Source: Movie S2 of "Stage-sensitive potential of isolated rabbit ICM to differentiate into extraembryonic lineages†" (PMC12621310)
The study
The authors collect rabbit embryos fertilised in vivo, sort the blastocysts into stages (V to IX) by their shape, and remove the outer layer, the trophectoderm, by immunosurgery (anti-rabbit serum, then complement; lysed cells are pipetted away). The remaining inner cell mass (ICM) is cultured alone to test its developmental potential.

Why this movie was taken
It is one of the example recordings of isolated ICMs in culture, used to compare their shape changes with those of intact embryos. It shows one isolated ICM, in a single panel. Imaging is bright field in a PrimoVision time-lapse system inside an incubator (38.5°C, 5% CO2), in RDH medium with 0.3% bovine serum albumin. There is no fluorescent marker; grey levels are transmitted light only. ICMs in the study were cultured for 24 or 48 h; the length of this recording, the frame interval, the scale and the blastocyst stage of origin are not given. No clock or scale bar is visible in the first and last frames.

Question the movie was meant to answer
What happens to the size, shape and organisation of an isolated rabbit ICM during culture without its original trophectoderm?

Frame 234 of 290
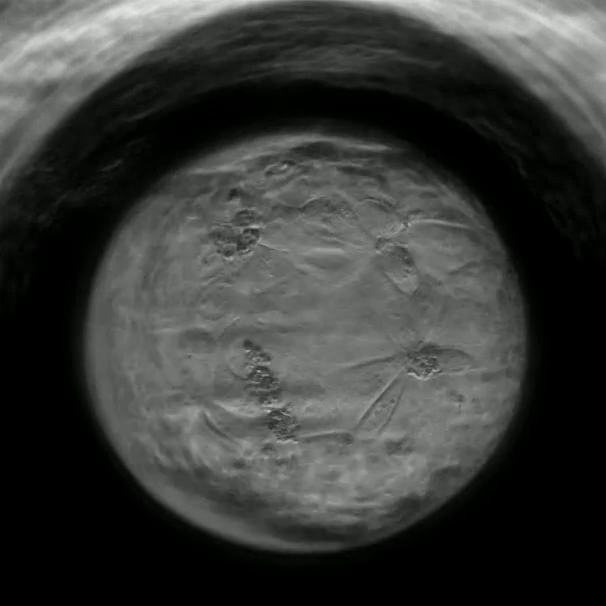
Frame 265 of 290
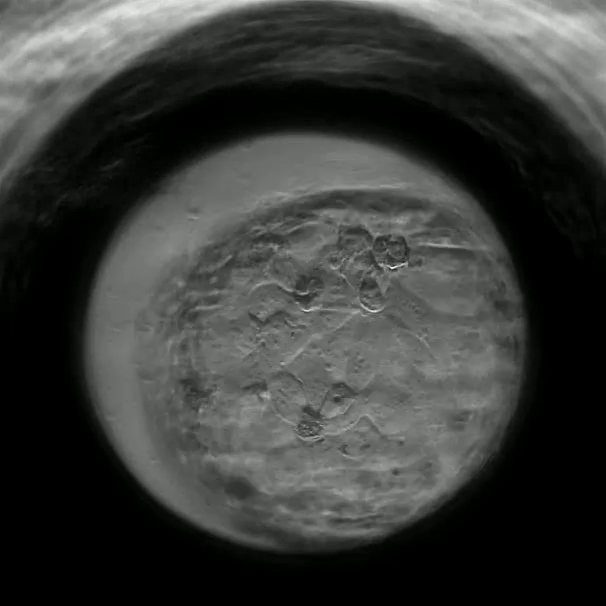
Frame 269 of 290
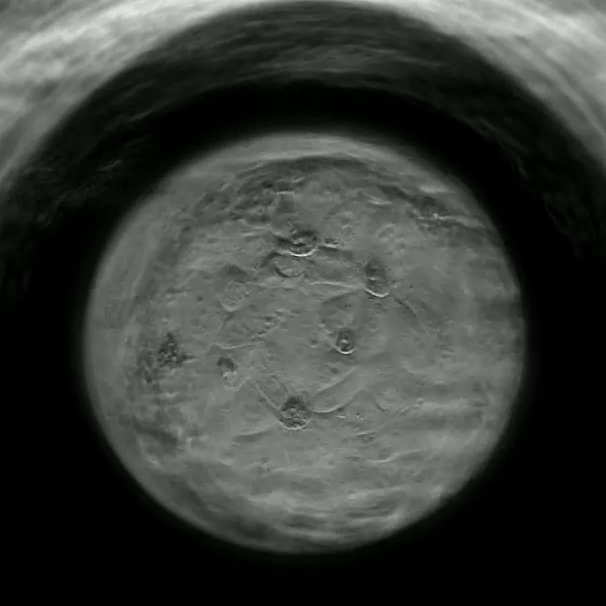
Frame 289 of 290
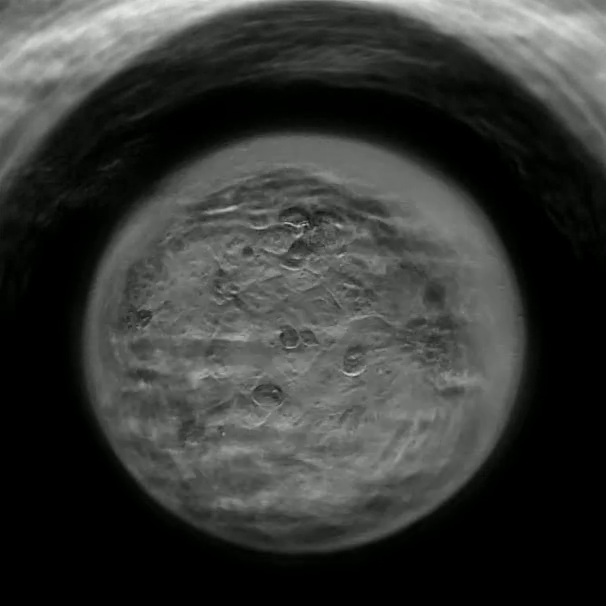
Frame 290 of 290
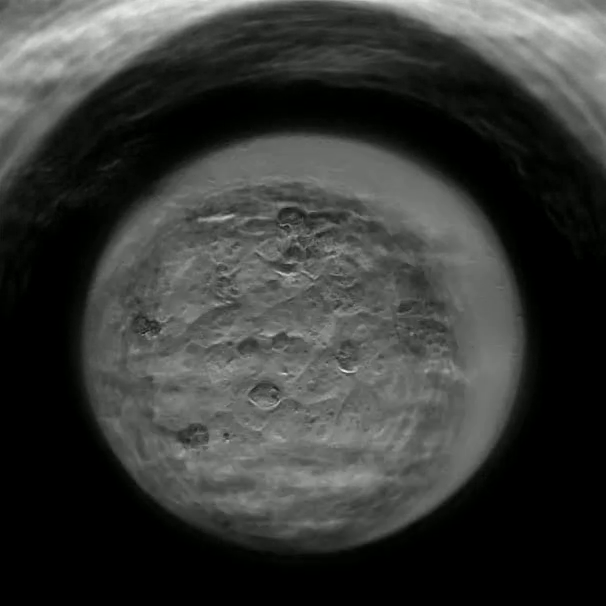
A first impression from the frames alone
Club-shaped, tapered cells radiate from more than one granular focus and could be a second cell layer. Seen: from about frame 223 straight lines converge near the isolated granular group. By 232-256 they flank narrow cells with rounded far ends. A club-shaped profile with a thin neck lies near the upper flank at 234-240, and by 256 a second dark focus there also has radiating lines. At 265 the cells around the lower group look like petals, and they elongate again on refilling. Known: in other epithelia, neighbours form rosettes around extruding cells; in mammalian blastocysts, endoderm cells can spread along the inside of the trophectoderm. Inference: the small tapered cells look unlike the large flat facets. They may be a separate population, such as endoderm-like cells crawling inside the wall and gathering at dying cells, rather than only wall cells in an extrusion rosette. Engulfment of debris is another possibility. Recurrence at two foci makes a single chance fold less likely.

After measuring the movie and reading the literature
Cells taper toward shared points beside debris
In one hollow sphere regrown from a rabbit inner cell mass, narrow cells meet like spokes at two points beside dark granular bodies; the one spoke cell whose origin could be followed came from a broad flat cell, but the movie cannot show which layer these cells belong to.

The tests that would separate one cell layer from two (depth, membranes, markers) cannot be made on this bright-field movie. What can be settled is that the pattern is real, and that nothing in it requires a second layer.

An isolated inner cell mass has regrown a thin-walled vesicle. At two of two named foci, narrow cells converge on a point. Around the lower granular group a radial-line score is at or below chance until frame 224, then rises to the 87th-99th percentile through 262. Two other granular groups score lower in five of six frames, although the upper-left one reaches the 89th percentile once.

The lower group did not create its spokes. It is present for over 30 frames without them. The vertex forms about 49 px away at 223, reaches the group by 225 and leaves it at 272-275, while two petals keep a common tip. The group is a passenger, held, stuck or merely overlapping; it is not the cell being extruded.

The upper focus gives the best clue. A broad flat cell with a nucleus and a dark granule at 226-230 is replaced by the small club by 233. The granule can be tracked automatically to 233 but not beyond. This is one cell; the origins of at least six other tapered profiles were not followed, and a rapid focus change is not excluded. The club's tip meets facet borders, and petals share borders. At 244-249 a ragged, then round body appears at its neck, resembling a dying cell leaving an epithelium. Death and tension are inferred.

I give about 60% to wall cells gathered in rosettes. A second, endoderm-like population keeps about 20%: the paper's stained cultures from early stages contain many SOX17 cells, mostly inside, and a threaded spindle and a late lens-shaped cell look detached from the facets. Engulfment keeps about 15%; no granule was seen entering a cell.

In the intact embryo of Movie S1 one fan of lines appears without a clump at its tip; Movie S3 is too opaque. The text parts read and Figs 5-8, S1 and S2 do not report the pattern. In mouse blastocysts neighbours surround or engulf dead cells. What remains new is one rabbit time-lapse example of a known kind of behaviour.

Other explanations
1. Second, endoderm-like population beneath the wall, about 20% (raised after Fig. 6). For: Fig. 6B shows many SOX17 cells spread widely in cultured ICMs from stages V-VI, and its legend places them mostly inside; Fig. 8 agrees. A threaded spindle body at 251-252 and a lens-shaped isolated cell at 278-289 look separate from the facets. Against: the one traced club came from a broad flat cell, and borders are shared. That broad cell could itself be an inner cell.

2. Cells actively holding or engulfing debris, about 15% as the main cause, compatible with the rosette. For: vertex and group stay together from 225 to about 271 while the group moves about 160 px (hand-anchored positions). Against: 0 granules seen entering a tapered cell, 1 of 1 lower group released looking whole, and 2 other granular groups without clear spokes.

3. Folds or tension lines alone, about 5%. For: the S1 fan. Against: closed, nucleated outlines that persist through deflation and refilling.

4. Chance overlap of vertex and debris in different planes remains possible for the lower focus; not excluded by co-movement alone.

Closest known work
Nearest: PMC8085119 (opened, passages). Fixed mouse blastocysts: 20-26% of dead nuclei lie inside neighbouring cells, 27-34% are surrounded by at least three intact neighbours, about 9.5% are extruded. Same: neighbours around dying cells in a blastocyst. Differs: mouse, fixed, no spokes or petals in the passages read. What is left as new is a time-lapse example, in one rabbit type A structure, of cells narrowing into spokes at two foci.

PMC13522565 (opened, passages): embryonic surface epithelium of zebrafish, and mouse trophectoderm, clear apoptotic cells. Same: flat embryonic epithelium acting on dead cells. Differs: fluorescence resolves uptake; multicell spokes not described in the passages read.

PMC5520696 (opened, passages): Drosophila polar cells are enveloped by neighbours before extrusion. Different tissue and sequence.

PMC9366165 and PMC10366360 (search results only): cytoplasmic strings in human blastocysts, another structure.

Extrusion rosettes in epithelia are established knowledge. Seven searches gave no rabbit example; this is not proof of absence.

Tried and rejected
The first automatic track of the lower group slipped onto spokes after about frame 250; replaced by hand-anchored positions checked by overlay. The granule track was meant to prove the club's identity; it holds only to 233. The idea that the lower group is the cell being extruded was rejected. The idea that any granular group scores as radial was tested on two others and mostly rejected, with partial rises at the upper-left group. No test for two sliding cell sheets was made; the relative motion at 223-225 is between debris and cell borders. No size is given because there is no scale; a 10 min interval is only inferred from the S3 clock.

